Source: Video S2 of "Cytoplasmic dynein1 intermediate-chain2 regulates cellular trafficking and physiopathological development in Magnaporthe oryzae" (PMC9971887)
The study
The authors study MoDync1I2, a predicted intermediate chain of cytoplasmic dynein 1, a microtubule motor, in Magnaporthe oryzae. They delete, overexpress and GFP-tag it, and examine growth, spore formation and infection of rice and barley.

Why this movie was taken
It is part of a set following the tagged protein in living fungus at different developmental stages; this one is of vegetative hyphae. The MoDync1I2-GFP fusion was introduced into the wild-type strain Guy11. Green is MoDync1I2-GFP only; there is no bright-field image and no separate marker for microtubules, nuclei or the cell outline. Single panel, 31 frames; the printed clock runs from 0.17 s to 5 min 0.18 s, so about 10 s per frame. Scale bar 10 µm.

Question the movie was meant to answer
Where is MoDync1I2-GFP found in a living vegetative hypha, and does its distribution change over five minutes?

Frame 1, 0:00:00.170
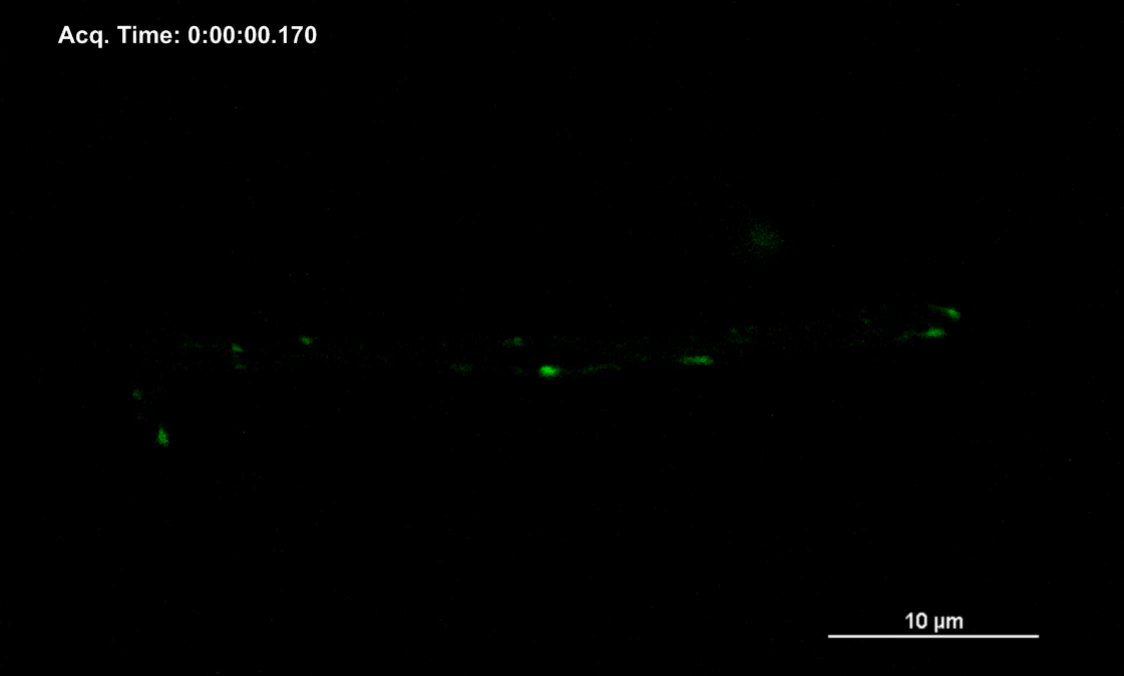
Cytoplasmic dynein 1 is the motor that carries cargo toward microtubule minus ends. Its heavy chains generate force, while intermediate chains such as the predicted MoDync1I2 help assemble the complex and link it to dynactin, the cofactor needed for processive transport. In other filamentous fungi, such as *Aspergillus* and *Ustilago*, kinesin-1 delivers dynein to microtubule plus ends, where it forms comet-like accumulations and can collect early endosomes for the trip back (PMC4148197); dynein also helps position nuclei. The movie asks whether MoDync1I2-GFP occupies such sites in a living hypha, and whether it redistributes over five minutes.

At the start, MoDync1I2-GFP is concentrated in a few discrete patches above a weak, grainy signal. The bright-field companion recording of this same hypha supplies the anatomy: a tip cell about 35 µm long, closed behind by a septum, and a side branch only about 4 µm long leaving the compartment just behind that septum. Two patches lie within about 1.5 µm of the apex, on opposite flanks, with faint tails pointing back; others are stretched along the axis in mid-cell; a weak pair lies on the septum; and one bright patch sits near the branch tip. Plus-end comets would explain this. Without a microtubule marker the track is not confirmed, and patches on vesicles or at the cortex remain possible. One frame cannot show which patches are moving.

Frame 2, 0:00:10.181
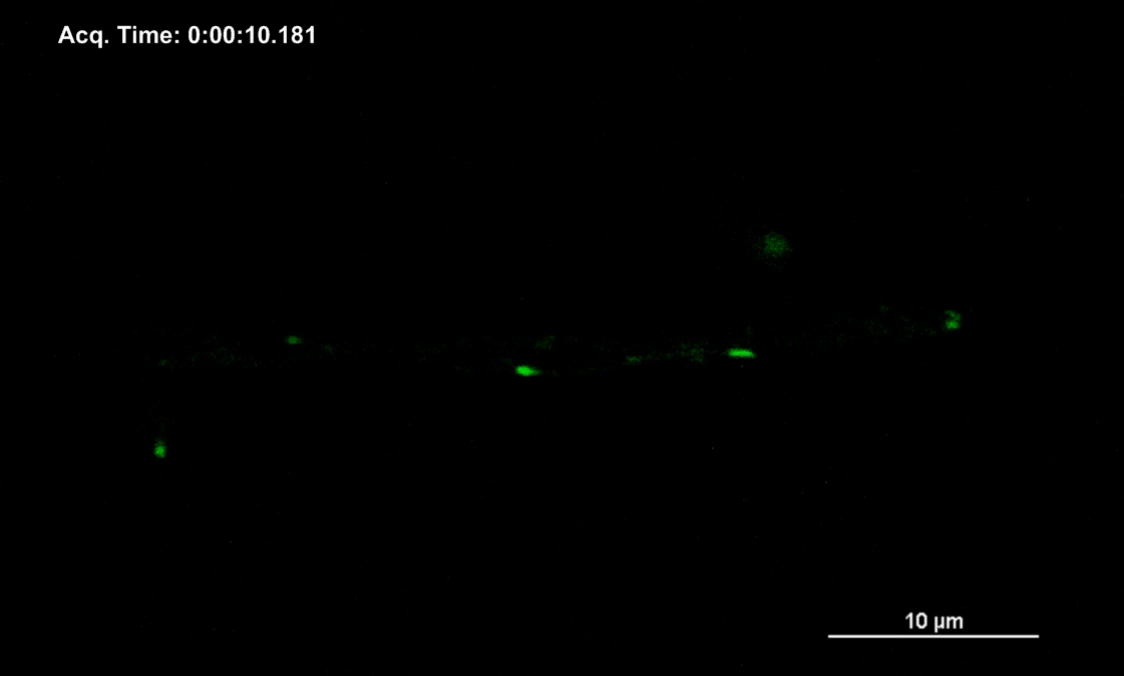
MoDync1I2-GFP patches probably ride growing microtubule plus ends, and those ends seem to point both ways along the tip cell. If the nearest patches are the same ones 10 s later, the bright mid-cell patch has moved about 1.1 µm toward the septum, its fainter tail now trailing behind. The next patch has advanced about 1.9 µm toward the tip, and a weaker one near the septum about 0.7 µm closer to it. These net rates, roughly 0.1–0.2 µm/s, resemble microtubule growth in *Ustilago* hyphae (0.18 µm/s, PMC8633829) but lie below the 0.44 µm/s average reported for *M. oryzae* hyphae (PMC10932144); dynein-driven cargo runs at about 1 µm/s or faster. Microtubule sliding could also carry the patches. In *Neurospora*, comets of the plus-end marker EB1 likewise move both toward and away from the tip (PMC3741187).

At the hyphal tip, the two elongated patches have given way to a compact cluster at the apex. The rear comet may have arrived there, or its microtubule may have shrunk and released the protein. The patch in the side branch also moved about 0.7 µm, up to the branch tip. Both mid-cell patches look brighter, but a focus shift could explain that.

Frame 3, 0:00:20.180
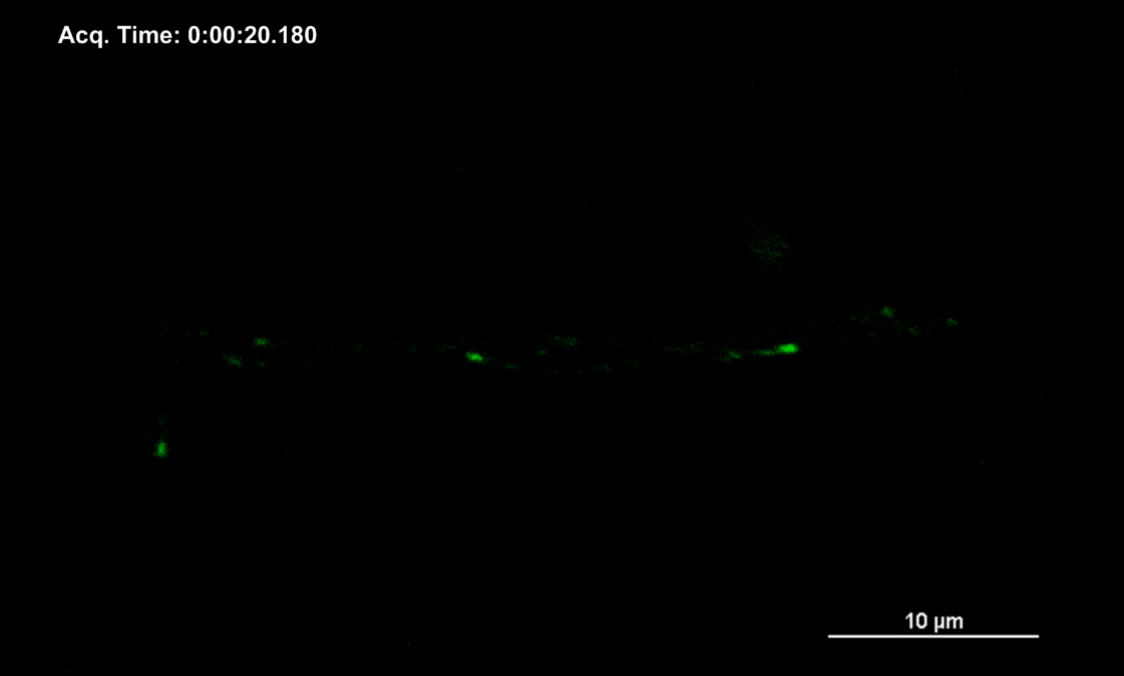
MoDync1I2-GFP patches keep travelling in opposite directions, which strengthens the view that dynein rides the growing plus ends of microtubules of mixed polarity. Assuming each patch is the nearest one 10 s earlier, the bright mid-cell patch moved another 2.4 µm toward the septum, and its partner moved about 2.2 µm toward the tip. Both run at roughly 0.2–0.25 µm/s, still slower than the average plus-end growth reported in this species. The partner now drags a tail about 2.5 µm long, perhaps protein left along the lattice as the end advances, or a second comet following. A weaker patch closed another 1.5 µm on the septum, where a spot now lies.

At the hyphal tip, the compact cluster has faded to a faint spot, with another weak patch about 3 µm behind on the opposite flank. Its microtubules may have shrunk and released dynein, or dynein may have left with cargo; a focus change is also possible. The patch at the side-branch tip has barely moved, so its plus end is probably paused against that second apex.

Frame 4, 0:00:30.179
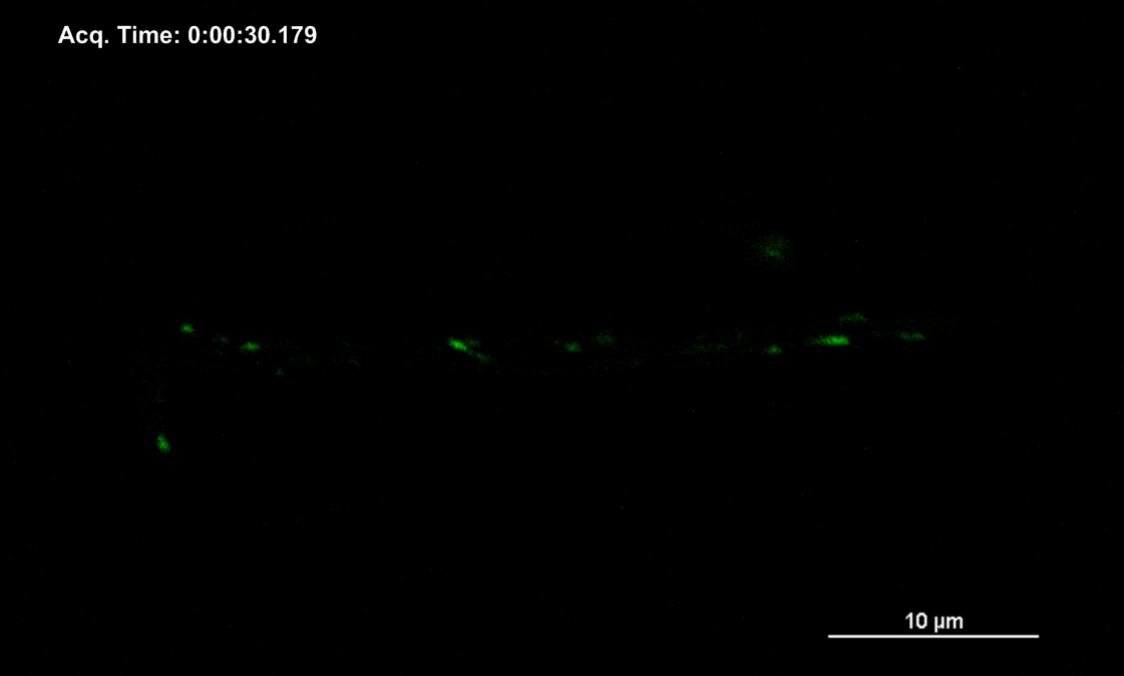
MoDync1I2-GFP keeps streaming both ways, and steady pace now argues more strongly for growing microtubule ends. If patches are matched to their nearest predecessors, the leading tip-bound patch advanced about another 2.3 µm (0.23 µm/s), its trail still attached. The weaker spot behind it moved about 2 µm, keeping nearly the same spacing. That favours a second comet following, on the same microtubule bundle or a neighbouring one. Two mid-cell spots may also have advanced toward the tip by 1.5–2 µm.

The patch heading for the septum slowed to about 0.1 µm/s and now trails two faint arms. Two plus ends converging in one bundle could give this shape, as could a pause in growth.

Near the hyphal tip, the terminal spot is gone and elongated patches lie about 2 and 5 µm behind the apex on opposite flanks, probably dynein gathering at new ends; at 10 s intervals, fast dynein-driven runs could be missed. A patch also appears behind the septum, in the basal compartment, so the septum may be approached from both sides. The side-branch patch stays put, as expected of an end held at the branch tip.

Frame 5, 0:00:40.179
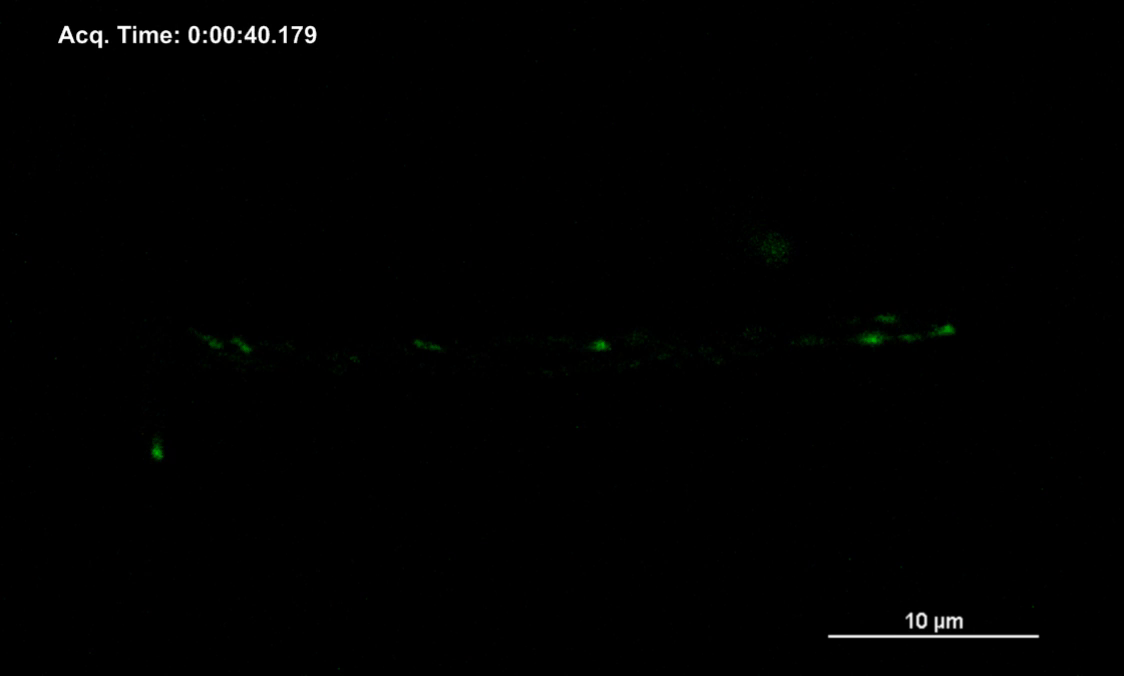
MoDync1I2-GFP is gathering again at the hyphal tip, as expected if growing plus ends deliver it there in successive waves. Matched to nearest predecessors, the bright leading patch, the parallel patch beside it and the terminal one each moved about 1.3–1.8 µm tipward (0.13–0.18 µm/s). The terminal patch brightened about 0.7 µm short of the apex, perhaps by capturing more dynein or merging with another comet. Offset, parallel patches suggest more than one microtubule track. The trailing spot moved a similar distance but became diffuse, so its microtubule may have stopped growing or left focus.

The mid-cell patch heading for the septum resumed at about 0.15–0.18 µm/s, with one short tail replacing the two arms; this fits a pause better than a lasting stop.

Elongated patches now flank the septum on both sides: the basal one probably advanced about 1.7 µm toward it, while the one in the tip cell has nearly reached it. Plus ends therefore seem to converge on the septum as well as on the tip. The side-branch patch crept about 0.4 µm farther, to the very branch tip.

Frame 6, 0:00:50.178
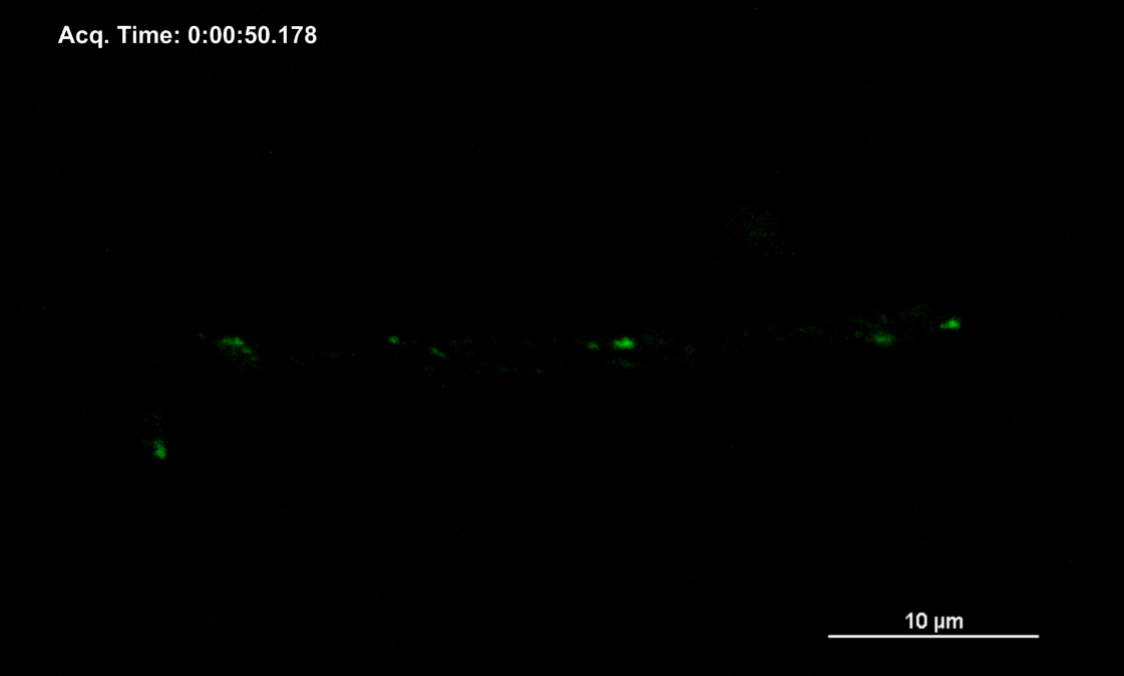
MoDync1I2-GFP comets appear to stall near the hyphal tip while others keep moving in mid-cell, as expected if microtubule ends slow, pause or shrink as they approach the apex. The terminal patch stays bright about 0.5 µm from the apex and shifts only about 0.3 µm, and the leading patch behind it also covers only about 0.4 µm and dims. The parallel patch has broken into faint specks, and the small patch between the two is gone; it may have merged with the terminal one, shed its dynein or left focus.

In mid-cell, an elongated patch is replaced by two spots about 2 µm apart. If one is the septum-bound comet, it kept moving at about 0.12–0.15 µm/s, and the other may be a separate plus end or protein left behind. A second patch apparently moved about 1.2 µm tipward, with a weaker spot now behind it.

At the septum, the patches from the two sides have drawn together into one cluster on the septum itself, so plus ends probably meet this cross-wall from both compartments and pause there. The patch at the branch tip barely moved, a third place where signal is held.

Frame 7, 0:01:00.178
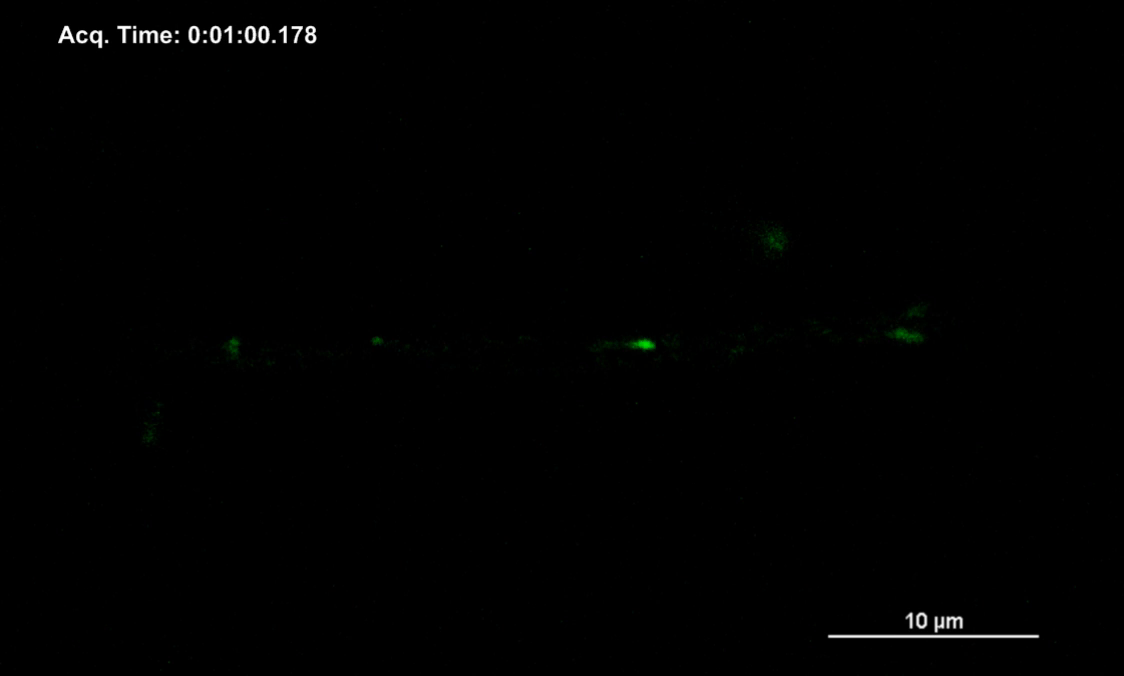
MoDync1I2-GFP is lost from the hyphal tip a second time as another comet approaches, so dynein there seems to turn over within tens of seconds instead of forming a lasting cap. The bright terminal patch has vanished; its microtubule may have shrunk, its dynein may have left with cargo, or it may have left focus. The leading patch behind it moved about 1 µm tipward (0.1 µm/s), so its earlier slowing was probably a pause, not a stall. A weak patch beside it suggests that the parallel track is still loaded.

In mid-cell, the bright comet advanced about 1 µm and now drags a tail where the weaker spot lay, which fits protein left along the lattice or a closely following comet. The patch heading for the septum slowed to about 0.08 µm/s, while the spot behind it disappeared. The cluster at the septum narrowed onto the cross-wall and dimmed.

The branch-tip patch, bright since the start, collapsed to dim, diffuse signal within 10 s, so that tip too holds dynein only temporarily. Diffuse signal brightened in the tip of a neighbouring, out-of-focus hypha.

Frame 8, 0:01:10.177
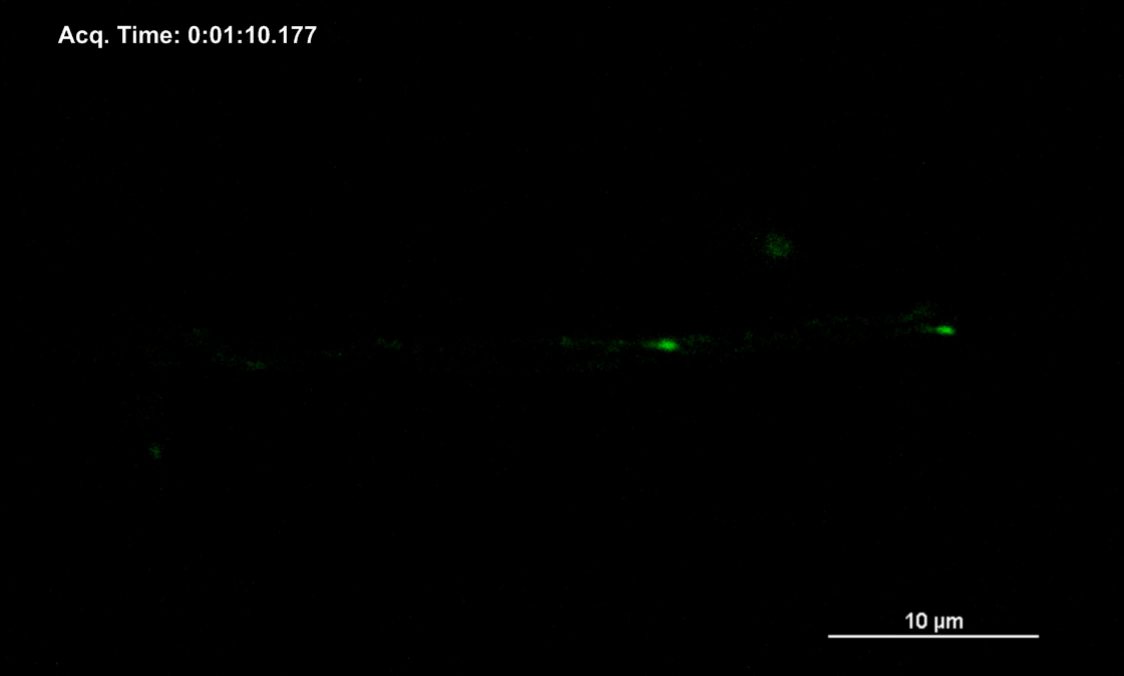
MoDync1I2-GFP is refilling the hyphal tip 10 s after the previous patch was lost there, which supports repeated delivery on growing plus ends over a lasting cap. The leading comet advanced about 2 µm (0.2 µm/s), faster than before. It also tightened into a bright head with a faint tail, as if a resumed plus end were loading more dynein, though sharper focus could contribute. The weak signal on the parallel track hardly moved.

The mid-cell comet held its pace, moving about 1.1 µm tipward (0.11 µm/s). Faint spots up to 5 µm behind it may be following comets or protein left along the lattice.

The septum-bound patch faded to a smear near its last position; it may have stopped growing and released dynein, or simply left focus. The septum itself lost most of its signal within 10 s, so dynein is not fixed to the cross-wall but comes and goes there as it does at the tip. In the side branch, weak signal became compact again about 0.7 µm farther along, near the branch tip.

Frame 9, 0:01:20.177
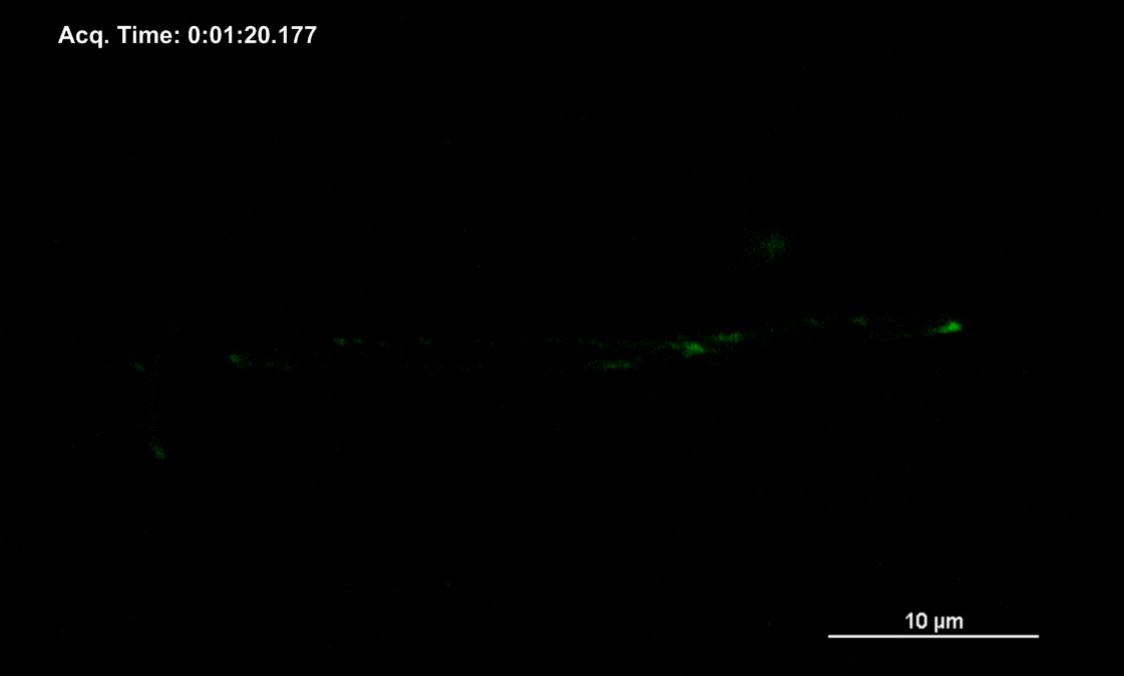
MoDync1I2-GFP is loading onto more microtubule ends at once in mid-cell, while the comet at the hyphal tip slows as if its plus end had met the apex. The tip comet advanced only about 0.4 µm (0.04 µm/s, down from 0.2) and now lies within about 0.5 µm of the apical wall, still bright, so its microtubule has probably paused without yet releasing its dynein. The weak signal beside it is gone; a small patch now lies about 4.5 µm farther back, too uncertain to match.

The mid-cell comet kept its pace, about 1.3 µm tipward, but became dimmer and broader. Elongated patches brightened ahead of it and behind it, the latter on the opposite side of the hypha, where only faint signal lay before. Separate plus ends on laterally spaced tracks would explain this, although a focus shift could contribute.

A septum-bound patch reappears about 1.7 µm beyond where it was last sharp at 1:00, as its earlier 0.08 µm/s would predict, so its fading at 1:10 was more likely dimming or lost focus than release. Weak signal is back at the septum. The patch at the branch tip barely moved.

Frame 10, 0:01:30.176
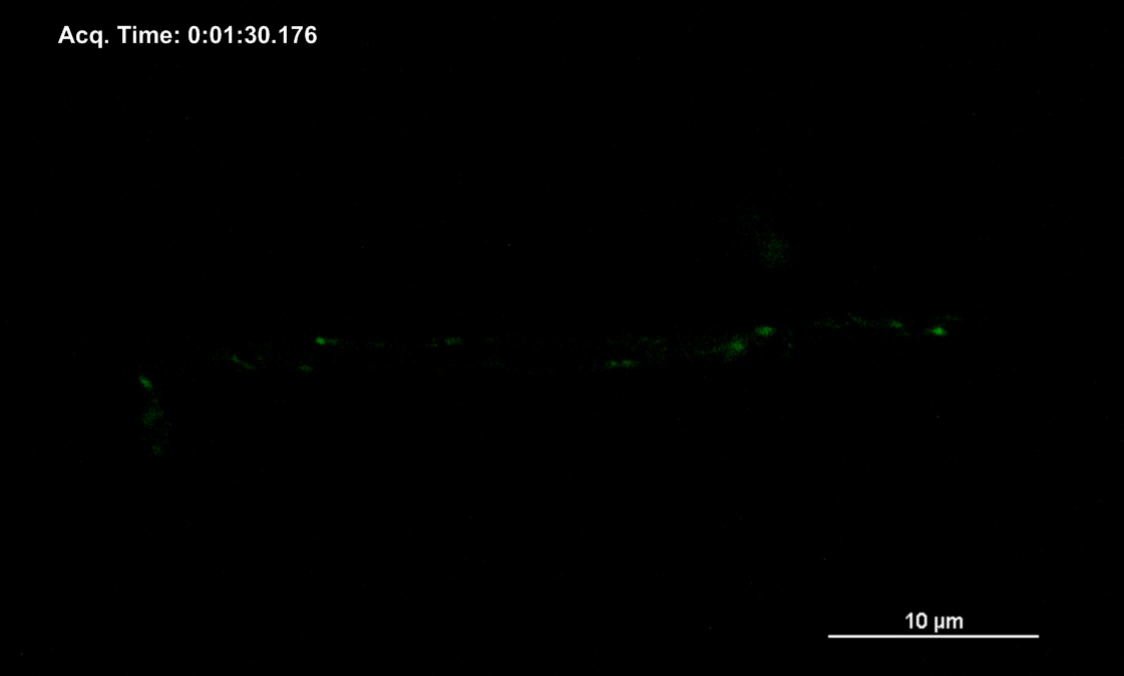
MoDync1I2-GFP comets speed up together in mid-cell while the hyphal tip gives up some of its signal, as expected if microtubule ends grow toward the apex and turn over there. Matched to nearest predecessors, the two adjacent mid-cell patches each moved about 1.5–2 µm tipward, and the small patch behind the tip about 1.7 µm (all near 0.2 µm/s). The elongated patch on the opposite side of the hypha shifted only about 0.2 µm, so drift of the whole hypha cannot explain the advance; its plus end has probably paused.

At the tip, the brightest signal now lies about 0.7 µm farther back, along the earlier tail, with only a faint trace beyond. A following comet may have loaded as the front one shed its dynein, or a shrinking end may have kept some.

The septum-bound comet moved about 1 µm closer to the septum (0.1 µm/s), and a fainter patch probably 1.2 µm tipward, consistent with mixed polarity. Behind the septum, a patch has moved about 0.8 µm from the basal compartment into the neck of the side branch while signal at the branch tip faded, so the branch is probably resupplied by plus ends growing in from its parent hypha.

